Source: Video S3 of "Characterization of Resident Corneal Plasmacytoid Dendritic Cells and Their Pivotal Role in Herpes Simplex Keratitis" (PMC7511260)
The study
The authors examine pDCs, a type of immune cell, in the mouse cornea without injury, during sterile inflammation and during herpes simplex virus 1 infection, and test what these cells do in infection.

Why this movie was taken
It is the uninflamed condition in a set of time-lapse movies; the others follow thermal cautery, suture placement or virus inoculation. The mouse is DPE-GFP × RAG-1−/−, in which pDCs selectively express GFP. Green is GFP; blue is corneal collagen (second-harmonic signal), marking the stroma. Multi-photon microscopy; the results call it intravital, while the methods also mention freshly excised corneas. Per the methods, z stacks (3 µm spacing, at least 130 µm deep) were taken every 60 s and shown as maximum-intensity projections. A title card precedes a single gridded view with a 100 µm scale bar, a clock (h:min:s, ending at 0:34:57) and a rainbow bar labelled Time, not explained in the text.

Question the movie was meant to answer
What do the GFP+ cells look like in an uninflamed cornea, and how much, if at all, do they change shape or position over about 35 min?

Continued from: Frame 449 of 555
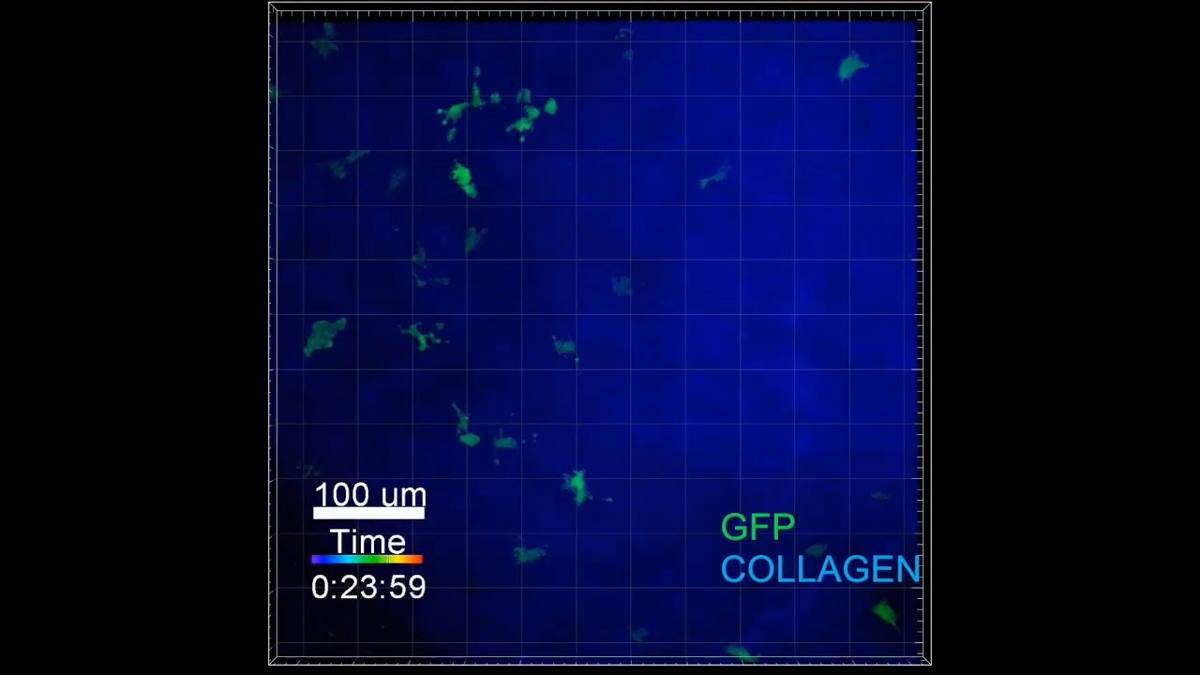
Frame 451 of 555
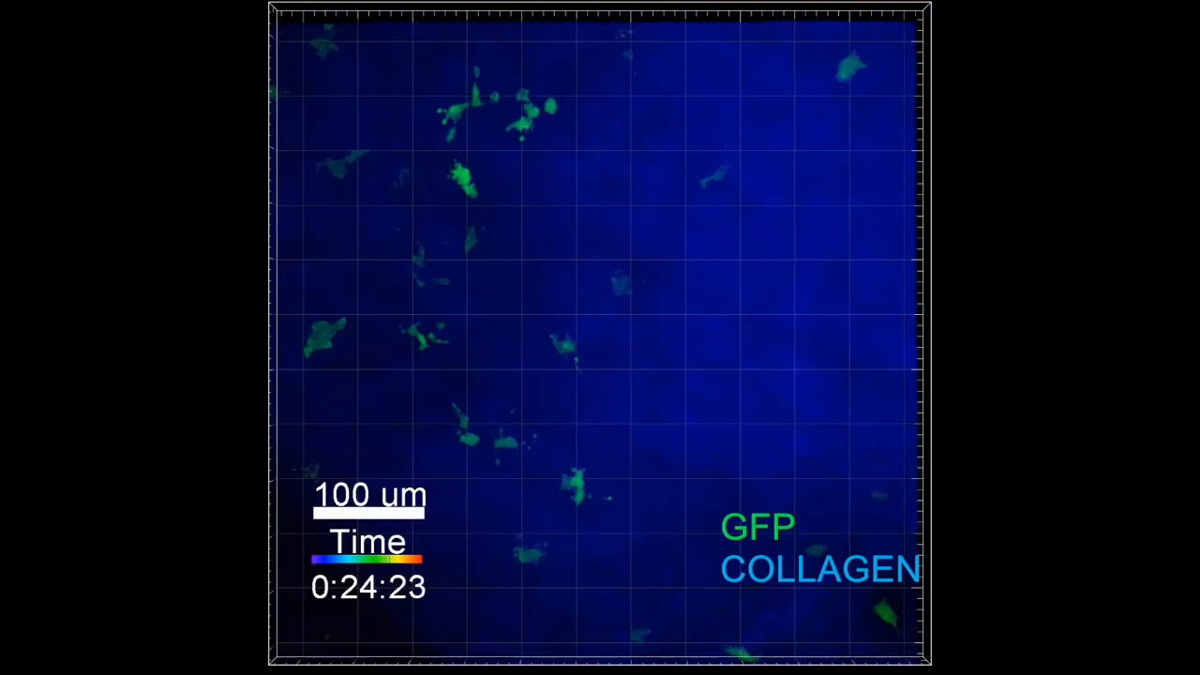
The pDCs remain in place across this single 24-second step, with every body keeping its neighbours and no cell arriving or leaving. An interval this short adds little about slow crawling, but it does show how far the faintest outlines can be trusted.

The faint elongated pDC at the collagen-poor side becomes more continuous, while the dim cell beside it breaks into weak fragments and another below narrows. The central pDC's body becomes slightly clearer. Opposite changes in nearby dim cells within one step fit slight depth movement and noise at the detection limit better than coordinated behaviour, and a refresh of the whole compressed picture at this point exaggerates them.

The bright pDC below the upper cluster is the useful contrast: its lobed upper edge and drawn-out lower end stay essentially the same across the step. Its recent elongation is therefore a lasting change of shape, not a flicker between samples.

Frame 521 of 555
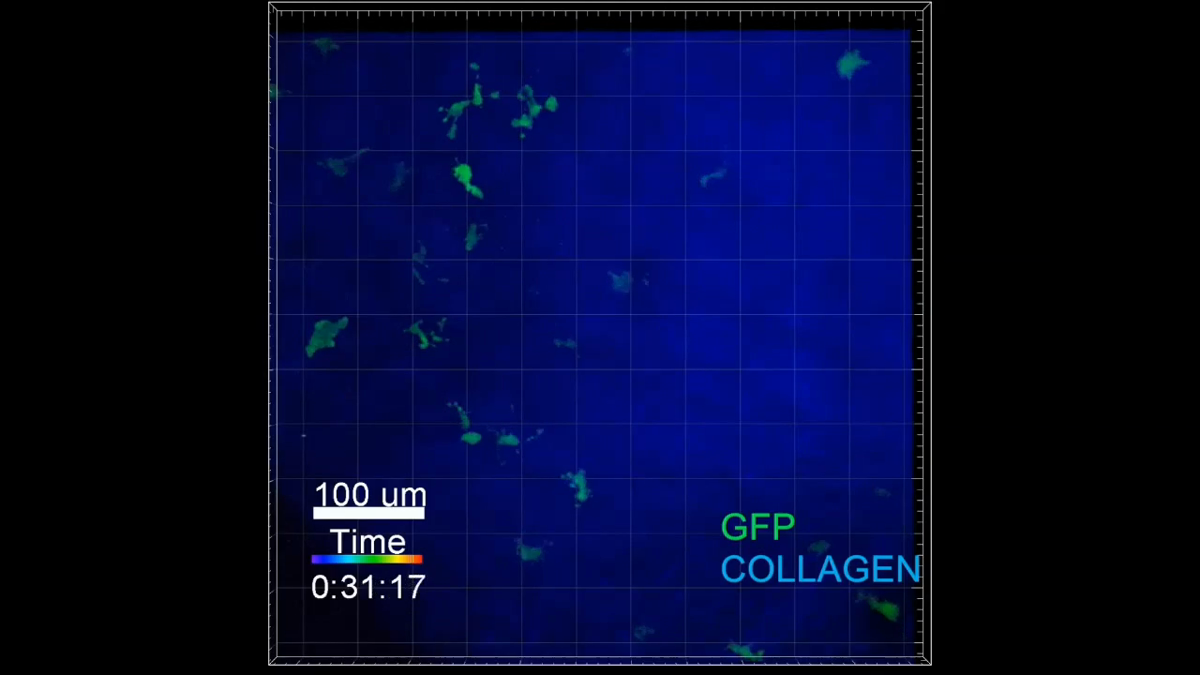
The pDCs remain resident past 31 minutes, keeping the same neighbours, while a few reshape around fixed bodies. The bright pDC below the upper cluster narrows the base of its drawn-out lower end into a neck with a rounded tip by about 27:14, and it keeps and slowly lengthens this extension to the end of the interval. Steady progress over many samples in a bright cell fits slow protrusion from an anchored body better than flicker.

The pDC in the lower corner of the collagen-rich side stretches out a narrow tail from about 26:00, spanning some 38 µm by 27:38. The tail thins and breaks up after 29:16 and is gone by 31:17, when an arm extends from the opposite side. This would fit probing without a stable front, though tilt could contribute.

The curved pDC shrinks to a speck and returns along its old outline. The central pDC brightens once at 28:51, then fades to a weak body and stays faint. Returns as abrupt as the curved cell's favour changes in sampled depth, but the two cells keep no common rhythm, so a single tilt of the whole tissue does not explain them.

The straight border of the imaged field moves about 6 µm while the cells barely shift, so its movement is not theirs.

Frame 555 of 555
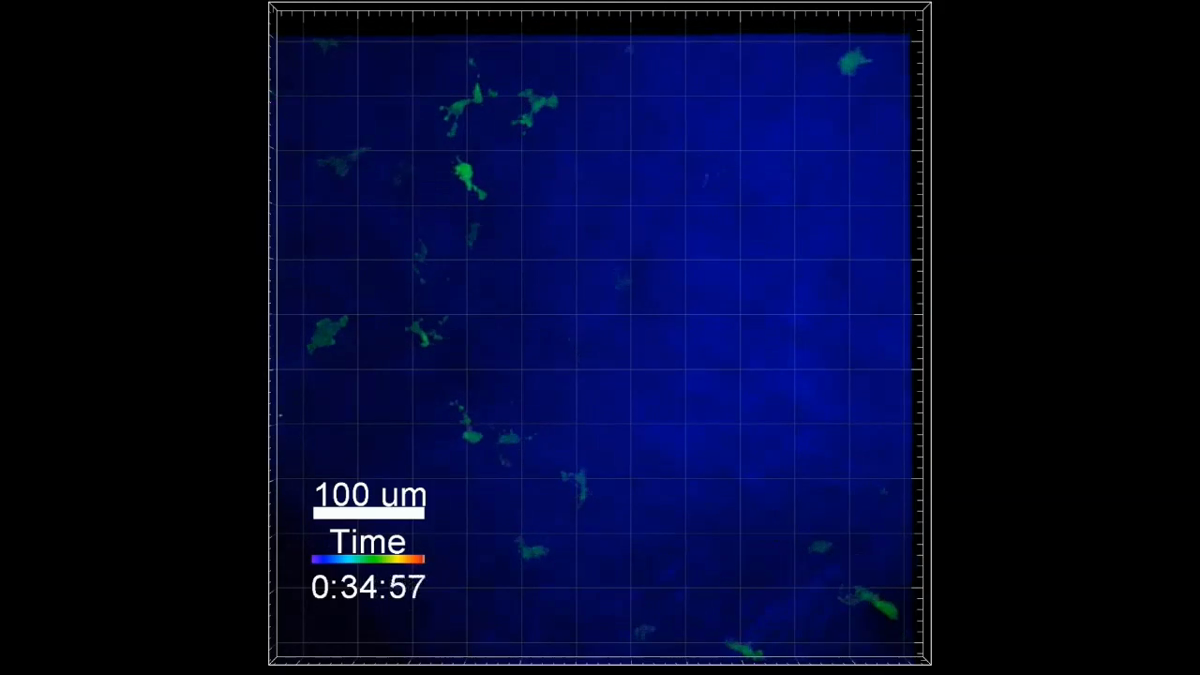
The pDCs finish the recording as they began, resident and well spaced. After nearly 35 minutes the main bodies keep the same neighbours and have moved no more than about 8 µm relative to one another, so net crawling in the plane is below about 0.3 µm per minute and no recruitment is evident. For this one uninflamed cornea, the baseline is stationary bodies with reshaping at the edges.

The corner pDC is a strong late candidate for active probing. Its new arm lengthens from the start of this interval, taking the cell from about 31 µm at 31:17 to about 50 µm by 33:19. Faint lobes at the tip then bring it to roughly 60 µm, while the brighter end stays put. Actin-driven extension could do this, although a faint arm entering the sampled depth remains possible. The bright pDC below the upper cluster continues its slow elongation: the neck becomes a thin stalk with a knob, a fine spike grows at the upper edge, and the cell reaches about 45 µm.

Many other pDCs lose signal. The branched cell in the lower middle dims by nearly half, the curved pDC recovers its outline by 32:30 and then disappears to a trace, and the central pDC fades too. Shared dimming fits a depth change or bleaching better than departure or death, though these last losses are not seen to reverse.

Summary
The uninflamed cornea keeps a scattered population of resident pDCs, which in other tissues sense viral nucleic acids and release type I interferon. At clock zero at least 20–25 GFP+ bodies are present, some compact and others branched or curved, mostly separate from one another. The tissue picture is held unchanged until 2:02, so behaviour can be read only from 2:26 on. To 34:57 the recognisable bodies keep the same neighbours, sharing a drift of a few micrometres, and no clear recruitment occurs.

Their edges vary more. The broad pDC in the upper collagen-rich corner shortens a 16 µm side process to a short spike by 8:56. The bright pDC below the upper cluster withdraws a side arm and, from about 20 minutes, stretches from about 30 to 45 µm as its lower end becomes a knobbed stalk. The lower-corner pDC extends a thin projection from about 16:40 that is lost by 22:20, a tail on another side from 26:00 that is gone by 31:17, then an arm on the opposite side that lengthens to the end. The curved and central pDCs fade and return before fading again, without a common rhythm, most likely as changes in sampled depth. The resting state is probably stationary bodies with slow local probing; no adhesion, actin or interferon is visible.

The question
The GFP+ cells are mixed in shape: compact bodies of about 20–30 µm alongside lobed, branched or curved cells up to about 50 µm. Over about 33 minutes of changing pictures they show no clear net crawling in the plane, moving no more than about 8 µm relative to one another, as 2:26, 8:56, 23:59 and 34:57 (frames 235, 299, 449 and 555) show. In uninfected mouse bone marrow, pDCs crawl at about 7 µm per minute (PMC9648966), so these cells are unusually sessile by comparison. Some outlines do change, most convincingly the bright pDC below the upper cluster, which elongates gradually while staying bright, and the lower-corner pDC, which is compact at 2:26 and spans about 60 µm at 34:57.

The movie answers position clearly for the cells that stay visible, but shape change only partly. Projection hides movement in depth, shifts in sampled depth can mimic growth or withdrawal, and GFP falls across much of the field late on. The printed clock steps by about 24 seconds, whereas the stated interval is 60, so rates depend on which is right. This is one field, possibly excised, without the inflamed comparison.

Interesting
1. Two pDCs reshape gradually while their bright bodies stay put: one elongates over about 15 minutes, and the lower-corner cell changes the side from which it extends. This could be probing without a stable front. Fairly confident that the first is real reshaping, moderately for the second, since it dims and tilt could contribute. Test by tracking both in three dimensions with a membrane or actin reporter, with and without Arp2/3 inhibition.

2. Several pDCs appear as lobes whose arrangement persists while thin bridges between them come and go. They may be branched cells with arms near the detection limit, more dendritic than typical round blood pDCs. Fairly confident that many lobes belong together, but not which belong to one cell. Test with sparse multicolour labelling and high-resolution stacks.

3. More pDCs are visible where collagen signal is weak. They may favour a particular layer or region, such as anterior stroma, but low confidence: depth, tilt and signal loss could produce this. Test by mapping pDCs in whole-mount corneas from limbus to centre, with depth measured from the epithelium.

